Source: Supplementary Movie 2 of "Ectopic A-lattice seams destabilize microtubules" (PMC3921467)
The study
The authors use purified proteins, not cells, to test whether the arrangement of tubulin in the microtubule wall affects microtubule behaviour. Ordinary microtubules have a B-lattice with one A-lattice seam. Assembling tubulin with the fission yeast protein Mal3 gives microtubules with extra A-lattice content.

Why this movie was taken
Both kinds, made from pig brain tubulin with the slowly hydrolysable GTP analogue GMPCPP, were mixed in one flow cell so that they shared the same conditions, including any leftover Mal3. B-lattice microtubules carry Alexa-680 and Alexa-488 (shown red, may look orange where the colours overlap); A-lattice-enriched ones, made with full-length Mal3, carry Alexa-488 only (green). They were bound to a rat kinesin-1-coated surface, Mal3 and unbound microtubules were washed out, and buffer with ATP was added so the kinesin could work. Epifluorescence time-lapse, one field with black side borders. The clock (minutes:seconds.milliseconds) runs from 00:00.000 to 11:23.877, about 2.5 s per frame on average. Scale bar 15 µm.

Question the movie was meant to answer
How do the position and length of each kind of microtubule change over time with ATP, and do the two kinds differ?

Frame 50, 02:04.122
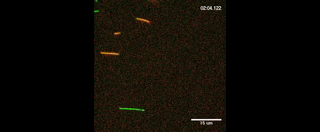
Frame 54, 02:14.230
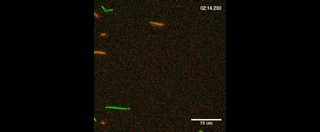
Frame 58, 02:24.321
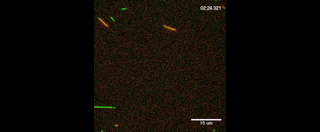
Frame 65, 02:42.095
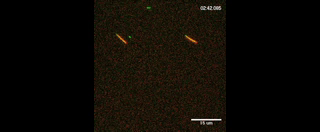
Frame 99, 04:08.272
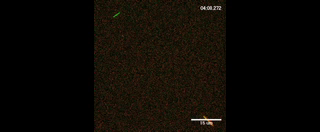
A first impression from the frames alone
Side-by-side neighbours on one motor lawn: only the A-lattice-enriched wall disassembles. The two microtubules glide in parallel a few micrometres apart at about 0.67 µm/s. The A-lattice-enriched one shrinks from about 3.2 to 1.4 µm (02:24 to 02:42), becomes a speck by 02:52 and then vanishes well inside the field. The B-lattice one stays near 7 µm and glides on to about 04:10. Buffer, leftover Mal3, illumination and local motor density are nearly the same for both, so the difference probably lies in the microtubule. Dye, assembly history and length still differ, and lattice type is assigned from label rather than measured.

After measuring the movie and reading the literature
Mal3-built microtubule dissolves beside a stable neighbour
Of two microtubules gliding side by side on the same motor surface, the one built with the yeast protein Mal3 shrank away within about 40 seconds while its ordinary neighbour kept its length, which is the result the source paper itself reports with this movie.

Two tests that the mechanism needs cannot be run here: finding the lattice of the same filaments, and swapping dyes within one flow cell. What follows is about behaviour.

Microtubules assembled with the fission yeast protein Mal3 are thought to carry extra A-lattice contacts. The first reader picked a pair gliding on kinesin in which only the Mal3-assembled, green-only member disappeared. The pair is real. From frame 55 to 69 the green one shortened from 3.9 to 2.0 µm at 63±5 nm/s; its dual-labelled neighbour, 4-5 µm away and about as fast, lost 3±1 nm/s over 40 frames. The green signal fell gradually and reached background at frame 71, well inside the field, with steady brightness per pixel before that. This is loss of polymer; whether the last unresolved fragment dissolved or let go is unknown.

The pair is typical. All 23 moving green tracks (about 19 filaments) shortened, median 60 nm/s; 14 dual-labelled tracks (about 13 filaments) had a median of 3.4. The classes overlap slightly: two green tracks are slower than the fastest dual-labelled one, a 10-frame track at the edge. Length does not explain the contrast: dual-labelled filaments of 2.8-4.0 µm lost 1-5 nm/s in four of six short tracks, the others being at the edge or at the resolution floor, where integrated signal did fall. Dye is unlikely: in Supplementary Movie 1 both kinds carry one dye, in separate cells, and the A-rich ones shrink faster and vanish from view; the paper reports similar stability for single- and dual-labelled ordinary seeds. The view changes four times, so filament numbers over the whole movie are not survival. The pair falls within one view.

The cause is inferred. The paper assigns lattice from earlier microscopy, about 50% A-lattice on average, and cannot separate seams from defects. Later work found variable seams and holes in GMPCPP brain microtubules without Mal3, and no A-lattice arrangement in S. pombe microtubules made with Mal3-143. That Mal3 assembly makes the difference is well supported; that A-lattice content does so is likely but untested here.

None of this is new. The paper built the mixed flow cell for this comparison, shows it in Fig. 2c, plots 58.8 against 2.5 nm/s in Fig. 2d,e, and says only the A-lattice-enriched microtubules shrank rapidly. The finding is a correct reading of one example of the headline result, and scores low.

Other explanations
Dye: Alexa-680 could stabilise. Against: the same-dye Movie 1, though in separate cells and with another Mal3 construct, and the paper's 488-only B control. About 3%.
Length: short filaments could vanish sooner. Against: 4 of 6 short moving dual-labelled tracks lose 1-5 nm/s (the other two are at the edge or at the floor), while short green ones of 2.8-4.4 µm lose 16-63 (9 tracks) and green ones of 8-16 µm lose 26-87. About 2%.
Detachment, defocus or bleaching: against, gradual decline of length and integrated signal with steady brightness per pixel. Letting go of the last sub-resolution piece remains open. About 2% for the shrinkage itself.
Residual Mal3 in solution: shared by both, and it slows shrinkage. Under 1%.
Holes or other assembly defects, or kinesin pulling on a weak wall, instead of A-contacts as such: not separated here; together about 35%. Fig. 6c shows Mal3-assembled GDP microtubules shrinking on rigor kinesin before ATP, so stepping is not needed there; for GMPCPP ones the paper reports stability in rigor.

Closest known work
PMC3921467 (opened; source): same movie, comparison and rates; my medians of 60 and 3.4 nm/s against its 58.8 and 2.5. Nothing is left as new.
PMC9788831 (passages read): GMPCPP brain microtubules vary in seam number along single filaments, with holes, without Mal3. Differs: shrinkage of individual filaments not measured in the passages read. It keeps holes open as a cause and suggests the control is not purely single-seam.
PMC5727398 (passages read; shares authors): S. pombe tubulin with Mal3-143 gave mainly 13-protofilament B-lattice; no A-lattice arrangement seen. Differs in tubulin and construct, and in nucleotide for the structure shown, but weakens assignment by assembly method.
PMC13345139, PMC10022682 (not opened; abstracts): kinesin-1 can damage or alter the lattice.

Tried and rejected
A first threshold sat in the noise and was discarded, then raised. End speeds (pair member: trailing 0.722, leading 0.656 µm/s) cannot show which end loses more, because there is no internal mark and the true gliding speed is assumed. Movie 1 tracking needs 12 frames and drops fast-vanishing filaments, so its A-rich median (10 against the paper's 22.6) is biased low and is used for direction only; its A-rich tracks starting below 4 µm have medians of only 6-9 nm/s. A survival curve was rejected because the view changes four times. An automatic test missed the change at 108/109 because frame 108 was empty; viewing found it. My first draft counted pieces of filaments as filaments and used a 2.2 µm filament as a length control; both are corrected. Searches found no test of seam number against shrinkage on the same filament, within open papers only.

